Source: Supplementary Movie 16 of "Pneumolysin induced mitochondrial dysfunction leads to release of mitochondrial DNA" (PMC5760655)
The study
The authors examine how pneumolysin (PLY), the pore-forming toxin of the bacterium Streptococcus pneumoniae, affects mitochondria in human alveolar epithelial cells and human lung tissue. One part uses a live-cell imaging assay to follow mitochondrial DNA (mtDNA) in real time.

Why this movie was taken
It is the unstimulated condition of that assay; no toxin is given. A companion movie shows cells given 1.0 µg/ml PLY. The cells are A549, a human lung alveolar epithelial line. Red is Syto82, a DNA dye used here to visualize mtDNA; grey is MitoTracker, a dye that labels mitochondria (MitoTracker Green according to the movie legend, MitoTracker Orange according to the related figure). Spectral confocal time-lapse, single panel with both colours merged. The printed clock runs from -60 s to 800 s; what marks time zero in this untreated sample is not stated. Scale bar 35 µm.

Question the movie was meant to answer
In cells without toxin, how do the intensity and location of the red DNA dye signal behave over time, relative to the grey mitochondrial label?

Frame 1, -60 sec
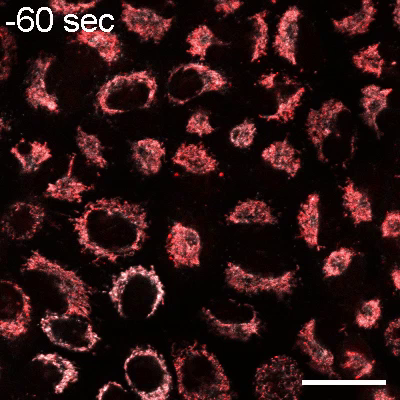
These A549 cells, a human alveolar epithelial line, carry mitochondria whose matrix holds many small mtDNA copies packed with protein into nucleoids behind two membranes. Respiration keeps the matrix electrically negative, supporting ATP synthesis and drawing in cationic dyes. In the companion experiment, PLY pores let ions such as calcium flood the cell, which could depolarise mitochondria and release their DNA; this untreated sample shows what mtDNA and dyes do on their own.

At this first time point the mitochondria look intact and retain Syto82. Its signal lies almost entirely within the MitoTracker-labelled mass, which rings the nucleus or is gathered to one side of it as a crescent or compact cluster, with short threads at the edges. Two compact, Syto82-rich spots already lie just outside the network of a compact cell at mid-field; dye-loaded lysosomes, DNA debris or mitochondrial fragments are possible. Cytoplasm and nuclei are nearly dark. Because nuclei hold far more DNA than mitochondria, their darkness suggests that Syto82 distribution reflects uptake into polarised mitochondria as well as DNA binding, so a later loss of signal would not by itself prove mtDNA release. Syto82 looks grainy, as nucleoids might, but single nucleoids are not resolved. The balance of the dyes varies, with MitoTracker relatively stronger in a few ring-shaped cells, probably from uneven loading or mitochondrial potential, so each cell is best compared with itself over time.

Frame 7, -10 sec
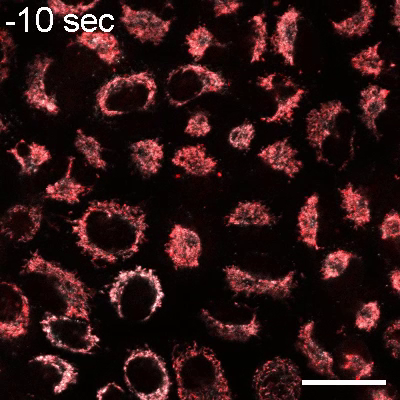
The A549 mitochondria hold both dyes steadily over these 50 seconds. In each cell Syto82 keeps roughly the same strength and stays within the MitoTracker-labelled network, while nuclei and cytoplasm remain nearly dark; the two compact spots beside the mid-field cell stay where they were. Continued respiration probably keeps the matrix polarised and the cationic dye inside. Neither a leak of mtDNA nor a shift of dye to nuclear DNA is visible, and the repeated laser exposure has not yet disturbed the mitochondria, which matters because excited DNA dyes can themselves cause photodamage.

The network is stable but not frozen. Around the nucleus of the large ring-shaped cell, short mitochondrial threads at the outer edge bend and change position by about a micrometre, while the dense perinuclear mass keeps its layout. Part of this displacement, about 0.6 µm, is a drift shared by the whole field; the rest could come from motor transport along microtubules or cytoplasmic jostling. The MitoTracker-rich cells keep their distinct dye balance, so that difference is a lasting property of those cells or their loading.

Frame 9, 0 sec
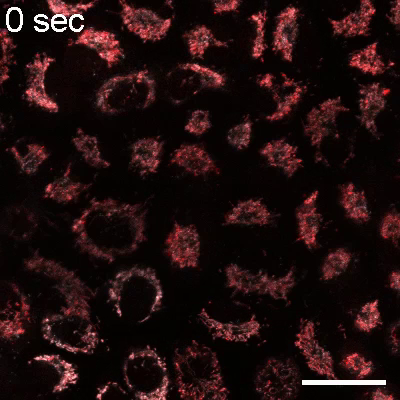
The mitochondria have probably not lost their DNA here; the confocal plane now most likely cuts the A549 cells at a different height. Syto82 and MitoTracker dim together in one abrupt step, both by about half in the large ring-shaped cell and its elongated neighbour, whereas the crescent-shaped network at the upper left dims least, by about a sixth to a fifth. The ratio of the two dyes across the field hardly changes. Threads now cross the formerly empty nuclear area in several ring-shaped cells, and the round gap in a small compact cell has filled in, as expected when the section passes over or under the nucleus.

Selective mtDNA release should lower Syto82 while sparing MitoTracker, and dye leaving depolarised mitochondria might brighten nuclei or cytoplasm; neither is seen. Some bleaching or mild depolarisation cannot be excluded. The step falls at time zero, which is when the companion movie begins to mark PLY as present, so a mock addition may have disturbed the focus here, though that is a guess. A frame taken at a shifted height is a poor reference for later intensities.

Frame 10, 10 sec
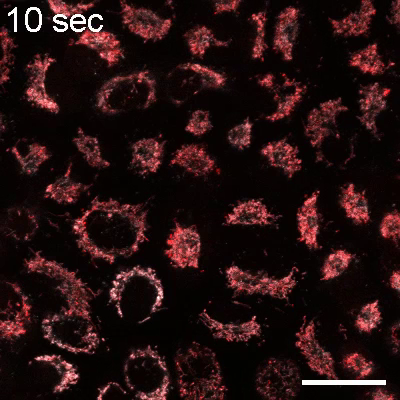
The A549 mitochondria still hold their mtDNA stain, and the dimming at time zero now looks like a shift of the confocal plane that is being reversed. Within 10 seconds Syto82 and MitoTracker recover together in the large ring-shaped cell, its elongated neighbour and the compact cells at mid-field, and blurred networks resolve into crisp threads and grains. The recovery is partial: across the field roughly half of the lost signal is back, in both dyes alike. Bleached dye would not return, and lost mtDNA could hardly be replaced this fast. A brief depolarisation with repolarisation is possible, but it would not explain the sharpening.

The recovery is also uneven: cells near the top change little, and two near the bottom edge now show a fine mesh across their centres, as if cut above or below the nucleus. The plane has therefore probably not returned to its old height. One of the two Syto82-rich spots beside the mid-field cell is visible again at its edge, while the other is still missing, as expected for objects at slightly different depths. Otherwise Syto82 remains within the mitochondrial networks, with no visible gain in nuclei or cytoplasm.

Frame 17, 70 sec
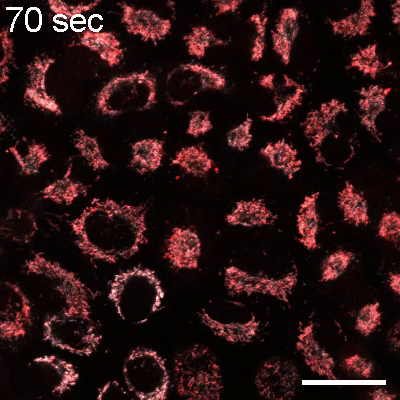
The untreated A549 mitochondria keep their stained mtDNA through this minute. Syto82 and MitoTracker brighten together by about a fifth, mostly in one step between 30 and 40 seconds after a slight dip at 30, and networks in the upper half look crisper. A joint, sudden gain again fits a small change in confocal height better than new dye uptake or DNA synthesis. Nuclei stay dark, so the matrix has probably stayed polarised.

Both compact, Syto82-rich spots beside the mid-field cell are in view again. The one that was missing after time zero returns at about 40 seconds, with the general brightening, close to where it lay before the shift, so it came back into focus and was not expelled. These may be dye-loaded lysosomes, DNA-bearing debris or isolated mitochondrial fragments. They are too few, and the networks beside them too unchanged, to indicate general mtDNA release.

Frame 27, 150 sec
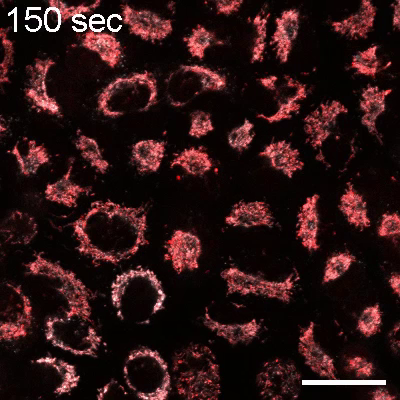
The untreated A549 mitochondria still keep their mtDNA stain together with MitoTracker, now two and a half minutes past time zero. Neither dye falls relative to the other in most cells, and nuclei and cytoplasm stay dark, which argues against mtDNA release or marked depolarisation.

The networks themselves are being rearranged at their margins. The large ring-shaped cell keeps its perinuclear ring while its peripheral threads bend and retract, and the thin mitochondrial arc around one nucleus at the right breaks into separate pieces. Transport, fission or threads leaving the confocal plane could each explain this. The plane probably did shift a little, since the two mesh-like cells near the bottom now show darker gaps. Threads look somewhat shorter and beadier in places, so mild light-induced fragmentation is possible but not established.

The two Syto82-rich spots beside the mid-field cell remain in place without multiplying around it, so they still give no sign of ongoing expulsion.

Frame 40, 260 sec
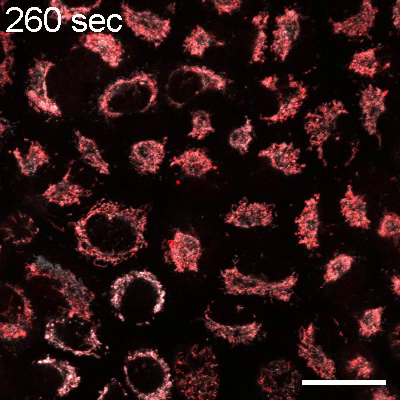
Stretches of mitochondrial network abruptly lose Syto82 while keeping MitoTracker, the first clear separations of the two dyes in these untreated A549 cells. A small one comes first: at 160 seconds the inner middle part of the elongated cell's network drops to less than half its Syto82 and refills by about 200. At 170–180 seconds the lower margin of the compact cell above it does the same. The largest begins at 240 seconds, when the upper, outer part of the elongated cell's network, about 100 µm² in section, falls to about a third of its Syto82 within 20 seconds and stays there at 260. A focus shift should have dimmed both dyes.

The lost dye can be followed. At 240 seconds a faint Syto82 haze fills the cytoplasm along the emptied network and then fades, and from 250 seconds this cell's nucleus is about a third brighter, while neighbouring nuclei are not. A small cation freed from the matrix would spread and bind nuclear DNA this way; hundreds of nucleoids would hardly leave together in seconds. Electrically connected mitochondria have therefore probably depolarised, perhaps through a light-induced permeability transition. Elsewhere, uncoupled hepatocyte mitochondria keep nearly all MitoTracker Green but quickly lose a potential-dependent dye (PMC9460511), and illuminated smooth muscle mitochondria start reversible depolarisations within 2–3 minutes (PMC4655370). Local mtDNA release is not excluded. Nearly all other networks keep both dyes, so these are local events without toxin.

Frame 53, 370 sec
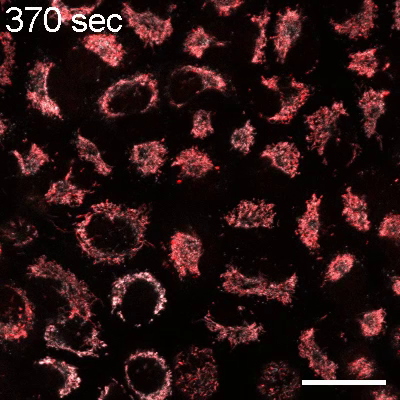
The elongated A549 cell has refilled its Syto82-depleted network, so the loss was reversible. The upper, outer stretch is still almost MitoTracker alone at 300 seconds; Syto82 then returns from about 310 and is clearly back by 340, more slowly than it vanished. The extra Syto82 in this cell's nucleus drains away over the same period. Dye that went out to nucleus and cytoplasm and came back fits depolarisation followed by respiration-driven repolarisation, with mtDNA that never left; escaped nucleoids could not be regathered or rebuilt so fast, so I consider local mtDNA release there unlikely. Reversible depolarisations confined to part of a cell occur in illuminated myotubes, where a blocker of the permeability transition pore makes them rarer (PMC4244163), so brief pore opening is one possible cause.

The large ring-shaped cell does the same on about half that scale. Its lower margin loses roughly two thirds of its Syto82, on one side at 290 seconds and on the other at 300, while MitoTracker stays; a faint haze lights the adjoining cytoplasm at 290, the nucleus gains slightly, and the margin refills by about 350–360. The compact cell above the elongated one dims at its lower margin again at 330–350. Elsewhere threads shift and the meshwork loosens slightly, but both dyes stay together, and the two mid-field spots persist.

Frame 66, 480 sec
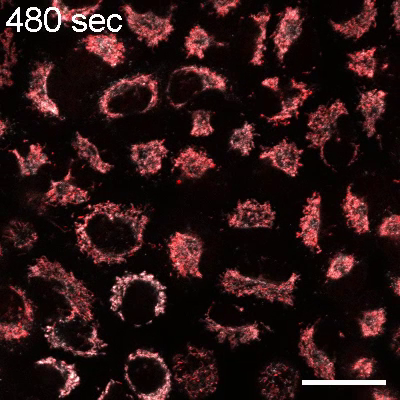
The untreated A549 mitochondria keep Syto82 and MitoTracker together through this interval, and both the elongated cell and the large ring-shaped cell hold their refilled Syto82 without another clear loss. Their matrix has therefore probably stayed polarised. Across nearly all cells Syto82 has by now slipped to about an eighth less, relative to MitoTracker, than at the start. This decline is slow, shared by all cells and not matched by a gain in nuclei or cytoplasm, so bleaching or gradual dye leak explains it better than mtDNA release.

The networks still change shape. At the right, the two limbs of the broken mitochondrial arc lengthen from about 390 seconds around their nucleus, though the rim stays open at its lower end. Between 440 and 450 seconds both dyes brighten together across the field, so a change in optical section contributes to such sharpening, although thread movement or fusion could add to it. My earlier suggestion of fission in that arc is now weaker. In the cell above it, the mitochondria joining an upper clump to the main crescent thin out, carrying both dyes, probably by movement or loss of focus.

One of the two mid-field spots now merges with the edge of the neighbouring network and is no longer distinct; the other persists.

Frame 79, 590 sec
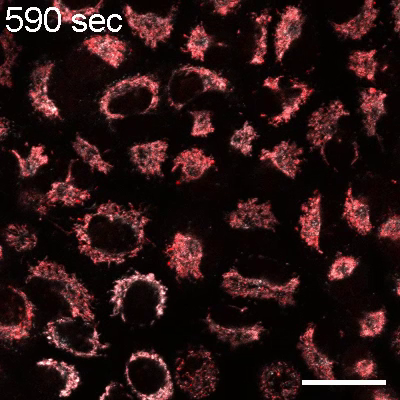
The untreated A549 mitochondria mostly keep Syto82 and MitoTracker together nearly ten minutes past time zero, but local, reversible losses go on. At 510–520 seconds a patch of about 20 µm² at the upper margin of the large ring-shaped cell loses most of its Syto82 and keeps MitoTracker, then refills by about 540–550; a smaller patch at its outer flank follows at 520–530, and one at the lower end of a ring-shaped cell further up at 550–560. The large ring-shaped cell also lost dye earlier, but at its lower margin, so different mitochondria of one cell probably depolarise in turn and recover. The elongated cell keeps its refilled Syto82 throughout.

The rectangular compact cell right of mid-field fades and blurs from about 550 seconds, but in both dyes and without nuclear brightening, which points to a change in optical section rather than DNA release.

Network outlines keep drifting. The mitochondrial rim at the right remains open at its lower end. In the cell above, the upper clump moves back toward the main crescent, supporting movement rather than permanent separation. Small dark centres open in a few compact cells, as expected if the section now passes nearer their nuclei.

The remaining mid-field spot now lies against an extension of the neighbouring network, which makes it more plausibly a mitochondrial fragment, though chance overlap is possible.

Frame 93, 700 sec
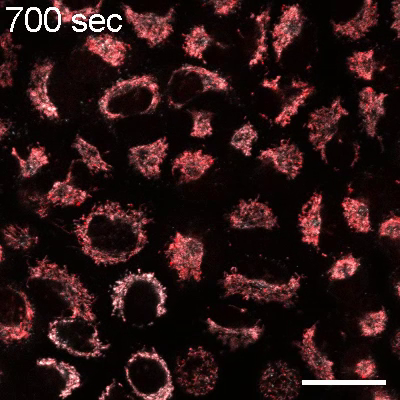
The untreated A549 mitochondria still keep Syto82 and MitoTracker together, with dark nuclei and cytoplasm, so neither mtDNA release nor a further loss of matrix potential is visible. The cell that earlier lost and regained Syto82 remains filled.

What changes is the edge of some networks. The tall crescent-shaped cell right of mid-field has a thin mitochondrial tail until about 660 seconds; by 690 its tip lies apart as a short rod, and the main network ends more bluntly. The rod still carries Syto82, so it is probably a mitochondrial piece with its own mtDNA rather than released DNA. Fission would explain this, as would retraction of the network or a linking thread leaving the optical section. The upper spike of the neighbouring cell becomes similarly discontinuous, and the upper clump in the cell with the wandering crescent separates again, so its earlier approach was not lasting.

The last mid-field spot is no longer distinct, leaving its identity unresolved.

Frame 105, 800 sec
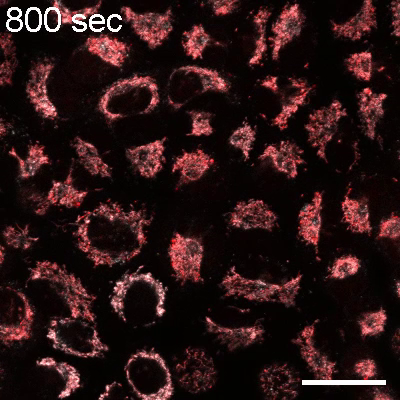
The untreated A549 mitochondria reach 800 seconds with Syto82 still inside nearly all MitoTracker-labelled networks, and nuclei and cytoplasm still nearly dark. Small local losses continue. The outer flank of the large ring-shaped cell loses about half of its Syto82 or more at 720–730 seconds and refills by about 750; its lower margin, and the upper corner of the tall crescent-shaped network right of mid-field, lose theirs at 790–800 while keeping MitoTracker. The recording ends before these last two could refill. The elongated cell does not repeat its large loss.

Network margins remain mobile. The spike above the cell right of mid-field is continuous again, and the tall crescent regains a thin tapering tail, while the rod beyond it is reduced to a small spot. Permanent fission, one reading I offered for these breaks, is now less likely than linking threads moving in and out of the optical section; refusion is also possible. A small Syto82-rich spot is again visible beside the mid-field cell, at the tip of its extension.

Over the whole movie, Syto82 therefore stays mitochondrial without toxin, apart from repeated local losses, all but the last of which reverse, and a slow general decline of about 15% relative to MitoTracker. Sustained, widespread loss under PLY would exceed this baseline, but would still need to be separated from depolarisation.

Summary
A549 mitochondria hold their DNA as nucleoids in a matrix that respiration keeps electrically negative. Cationic Syto82 therefore probably reports matrix polarisation as well as mtDNA, which would explain why DNA-rich nuclei stay dark. From -60 to 800 seconds, nearly all cells keep Syto82 within their MitoTracker-labelled perinuclear networks. Both dyes dim together at 0 seconds and recover about half by 10 and most of the rest by 150, most likely because the confocal plane shifted.

Against this stable background, parts of single networks repeatedly lose Syto82 within 10–20 seconds, keep MitoTracker, and refill, mostly over 30–90 seconds. The elongated cell does so at 160 and, most extensively, from 240 to about 340 seconds; the large ring-shaped cell at 290–350, 510–540, 720–750 and again at 790; smaller patches appear in a few other cells. During the two largest losses a faint Syto82 haze crosses the adjoining cytoplasm and that cell's nucleus brightens slightly, and the nuclear gain in the elongated cell drains as its network refills. Reversible depolarisation explains this better than DNA loss and replacement. Network margins bend, separate and rejoin throughout, through transport, possible fission and fusion, or threads crossing the optical section. Sustained, widespread loss of mtDNA stain is not seen.

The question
Without toxin, Syto82 remains mitochondrial for the whole recording. Its intensity falls slowly, by about 15% relative to MitoTracker in nearly all cells, as bleaching or gradual dye leak would produce. The frames at -60, 10, 480 and 800 seconds show the overlap, with nuclei and cytoplasm nearly dark; the 260-second frame shows the largest local loss, which reverses. A few Syto82-rich spots lie outside the networks from the start, without accumulating.

The movie answers the question clearly for dye location, and for intensity only as a ratio, because focus changes move both dyes. It cannot establish mtDNA content, since Syto82 also probably depends on membrane potential. In the companion movie with PLY, by contrast, Syto82 leaves most networks within about 100 seconds and stains nuclei to the end, so the response is widespread and does not reverse; that comparison alone does not separate depolarisation from mtDNA release.

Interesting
First, patches of up to about 100 µm² lose Syto82 within 20 seconds and refill more slowly, first clearly about 220 seconds after imaging began. In other cells, light-provoked potential flickers begin after 2–3 minutes of illumination and mark electrically connected mitochondria (PMC4655370), and a permeability transition blocker reduces them (PMC4244163). I am confident that the losses are real and reversible, since the dye can be seen outside the mitochondria; less so about their cause. TMRM imaging with labelled TFAM, varied laser dose and cyclosporin A would separate depolarisation, nucleoid loss and permeability transition.

Second, a few ring-shaped cells remain MitoTracker-rich from start to end. They could differ in mitochondrial potential, mass or mtDNA content, or simply in dye loading. The difference is clear; its meaning is uncertain. Ratiometric potential imaging followed by DNA and TFAM staining of the same cells would test this.

Third, two compact Syto82-rich spots beside the mid-field cell are there from the first frame and later merge with its network or leave the focal plane. They might be lysosomes, mitochondrial fragments or DNA debris; my confidence in any identity is low. LAMP1 and outer-membrane markers, DNase controls and z-stacks would distinguish these.

